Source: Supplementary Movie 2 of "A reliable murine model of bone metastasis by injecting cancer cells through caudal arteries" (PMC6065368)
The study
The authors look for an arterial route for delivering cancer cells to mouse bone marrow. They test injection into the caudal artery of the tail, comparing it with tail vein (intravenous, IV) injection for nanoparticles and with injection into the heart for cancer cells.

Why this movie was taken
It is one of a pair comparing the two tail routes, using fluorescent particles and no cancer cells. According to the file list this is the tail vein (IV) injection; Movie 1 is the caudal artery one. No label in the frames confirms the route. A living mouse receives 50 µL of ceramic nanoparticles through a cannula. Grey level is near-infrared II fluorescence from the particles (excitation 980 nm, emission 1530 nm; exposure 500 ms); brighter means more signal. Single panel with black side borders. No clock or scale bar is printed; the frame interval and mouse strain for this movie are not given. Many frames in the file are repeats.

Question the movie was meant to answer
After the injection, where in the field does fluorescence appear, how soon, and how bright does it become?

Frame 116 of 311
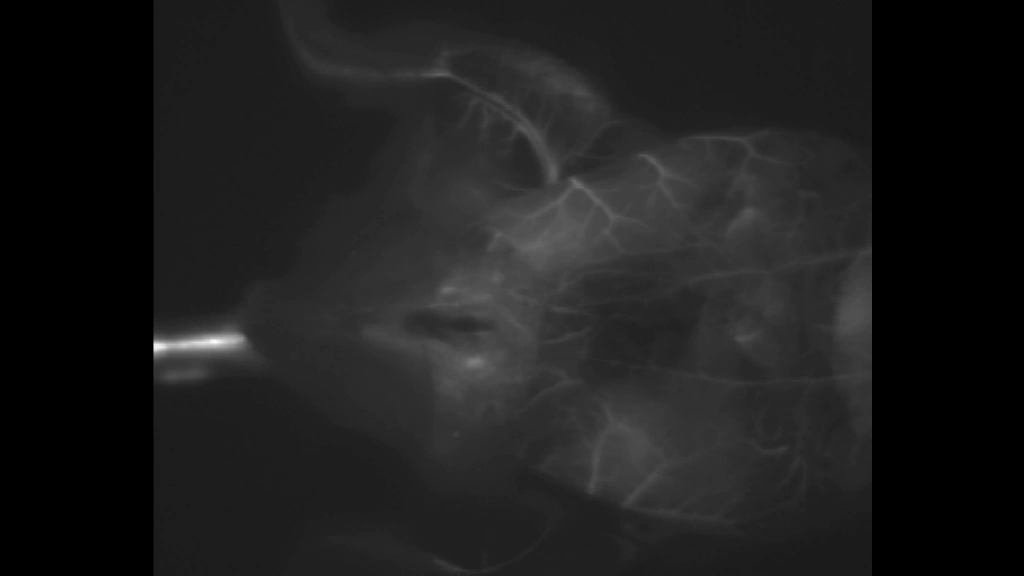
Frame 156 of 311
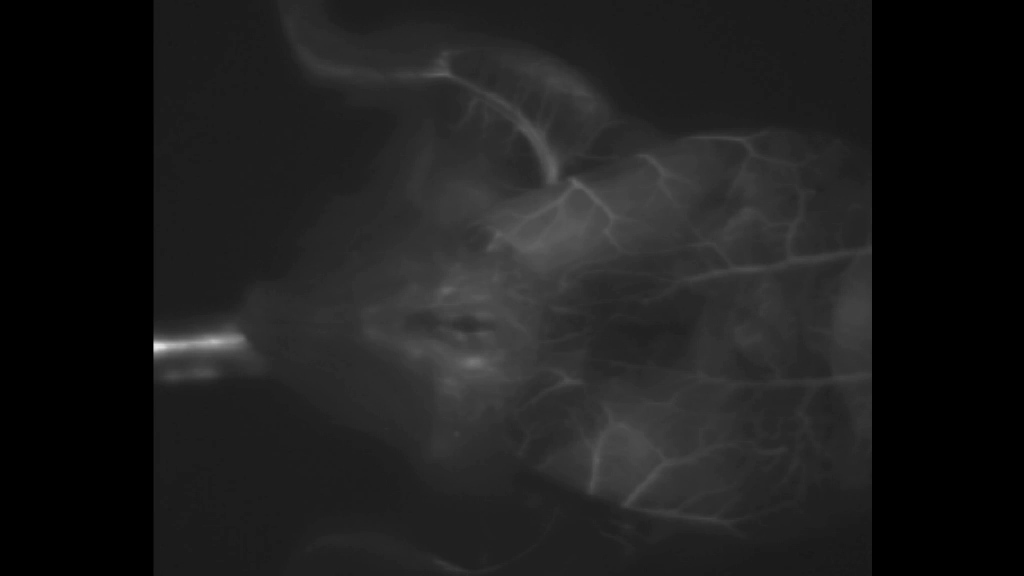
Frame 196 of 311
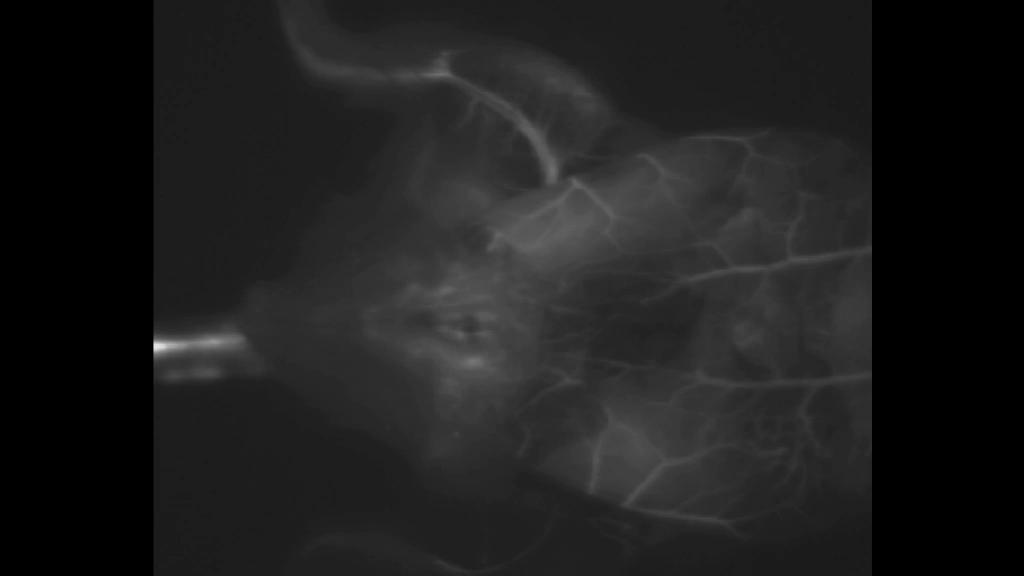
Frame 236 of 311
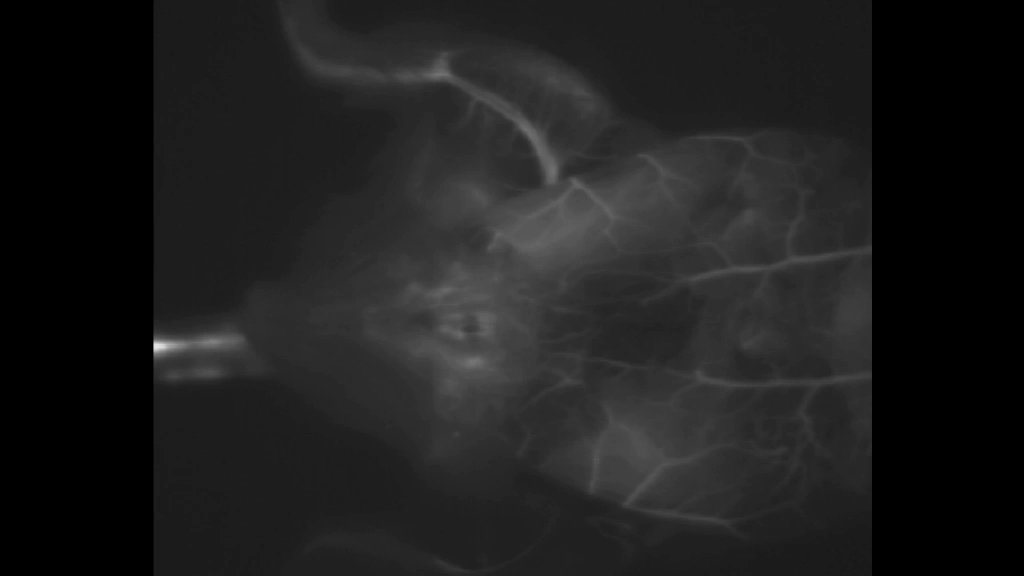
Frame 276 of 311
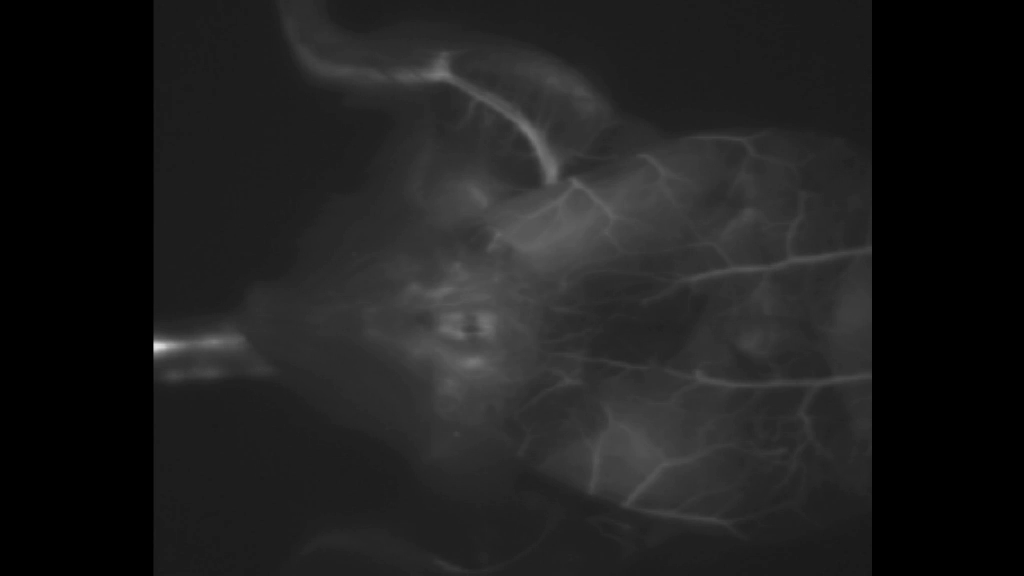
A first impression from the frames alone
A late, focal ring of signal forms around the perineal opening after neighbouring tissue has levelled off. Frames: the slot is dark at 61–88, narrows from about 96, and by 236–306 its border is one of the brightest non-tail structures, while nearby rump haze hardly rises and outlines stay in place. Established: capillary beds normally level off soon after the arterial pass, whereas venous plexuses and erectile tissue have large, slow blood pools, and leaky mucosa can accumulate particles. Inference: this is a separate slow compartment, such as a perianal venous plexus, genital cavernous tissue, local leakage, or tail-base blood draining through pelvic collaterals. Slow relaxation of the opening could also expose perfused mucosa.

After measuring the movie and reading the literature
Midline patch fills late after tail-vein injection
In one mouse given particles through the tail vein, a small midline patch that is probably the external genitals stayed dark while nearby tissue lit up, then filled from its edges inward and ended brighter than its surroundings; slow blood exchange is the likeliest cause, but skin surgery close by or particle build-up could look the same, and the second mouse did not show it.

One of the two mice imaged shows this, and the other does not. In Movie 1 the region judged by position to correspond stays dim, peaks near frame 99 and then falls. Route and animal differ, so that is a weak test, but it is the only one available. Sex, organ and an intact-skin control are missing, so the cause is untested.

What is seen is firm. Most tissue here fills soon after tracer arrives at about frame 51. A midline patch between tail and bladder stays dark at frames 61-91, then fills, ending as two bright lobes around two small dark points. From frame 89 to 309 the lobes rise from 5 and 16 grey levels to 64 and 70, while the upper rim stays near 44. Filling runs from edge to core: half-time rises with depth inside the patch (Spearman 0.59-0.85 depending on region and threshold). So the late, focal signal is real, but it is the slot filling, not a ring around an opening.

Tissue beside the slot shifts by 0.7 px at most, and a 3-px control was recovered. Before injection the patch nearly matches its surroundings, yet at frame 89 its darkest part has about 6% of the rim's tracer signal, which argues against a cover. No pixels are saturated.

The likeliest cause is slow blood exchange. A pale patch with a dark dot in the paper's bright-field panel maps by eye to this spot, probably the genital papilla. Contracted sinusoids restrict flow in flaccid erectile tissue.

Several results count against a confident reading. The modelled time constant runs from 23 to 194 images depending on the input curve, and accumulation without washout fits the core as well. The cranial lobe rises in two steps. Nothing has levelled off by frame 309; bright area is still growing, and 183 of 1,193 bright pixels lie outside the original patch. Leakage or retention therefore stays open. Surgical constriction is nearly as likely as normal slowness: skin had been removed close by, although Movie 1's mouse was skinned too.

The paper reports only slow and modest illumination after tail-vein injection, and Fig. 1b stops at 5 s with the slot still dark. Supplementary Fig. 8 is an artery diagram. The nearest paper opened shows delayed dye arrival in ischaemic mouse limbs. What is left as new is the site and the inward filling, in one mouse. Intact mice of known sex, a blood-confined tracer, longer imaging and sections would decide it.

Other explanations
1. Surgery, cold or pressure constricting vessels, then slow refilling from the edges (about 35%). For: abdominal and thigh skin is removed and the fur edge lies beside the lobes; the other late spot maps by eye into a red exposed patch; two-step cranial rise. Against: tissue a few pixels away fills at once, and Movie 1's mouse was also skinned yet shows no late filling. Not separable from the best explanation here.

2. Leakage, bleeding or particle retention (about 18%). For: no plateau; pure accumulation is not rejected; bright area still grows and 183 of 1,193 bright px lie outside the original patch. Against: 85% of bright pixels stay inside the patch and filling starts at its edge. My earlier point that the outline is fixed holds only for a threshold scaled to the peak and not for a fixed one. Passive diffusion over about 1 mm in tens of seconds is too slow (inference).

3. The opening relaxes and exposes mucosa (about 3%). Against: shifts of 0.7 px or less beside a 34-px slot; no slot seen before injection.

4. Fluid or an object hiding signal (about 2%). Against: pre-injection signal 35.5-37.1 in the lobes versus 37.9-38.3 beside them, yet the darkest slot pixel at frame 89 had about 6% of the rim's tracer. Caveat: baseline light may come from the surface.

5. Tail blood through pelvic collaterals (about 2%). For: lobes rise as the tail falls (r -0.91 to -0.96). Against: both are smooth trends; image-to-image changes correlate at -0.03, 0.12 and 0.47 (n = 40), the last of the wrong sign; no connecting vessel seen.

6. Display or codec artefact: rejected, neighbours are flat.

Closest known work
Nearest opened: PMC2626246 (passages). Indocyanine green series in mice after tail-vein injection; normal limbs peak at about 20 s, ischaemic limbs much later. Same: late tracer arrival marks low perfusion, and the authors warn that leakage mimics it. Different: ligated hind limb, other dye.

PMC9615422 (passages): mouse corpus cavernosum explants; contracted sinusoids restrict flow. Same: a mechanism. Different: no in vivo tracer.

Not opened, search openings only: PMC12905676 and PMC9187268 (human flap angiography); PMC6160486 (NIR-II hind-limb vessels).

Left as new: the site, the edge-to-core order and the final excess over the rim, in one mouse. Ten searches of titles and abstracts found no such report in mouse genitalia.

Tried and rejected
- Motion: shifts of 0.7 px or less beside the slot, positive control passed. A first attempt stopped on a software argument error. Inside the slot not tested.
- Saturation and display scaling: none found.
- Fixed outline as evidence against leakage: withdrawn, depends on the threshold.
- One-compartment time constant as evidence for a blood pool: withdrawn as decisive; reference-dependent, and pure accumulation not excluded.
- Same model on the (475,190) spot and hind-limb vein: poor fits (rms 3.7 and 6.4).
- Tail drainage: no matching image-to-image changes.
- Late filling in Movie 1: not found.
- Seconds: matching Fig. 1b by eye suggests about 0.6-0.8 s per image, inference only.

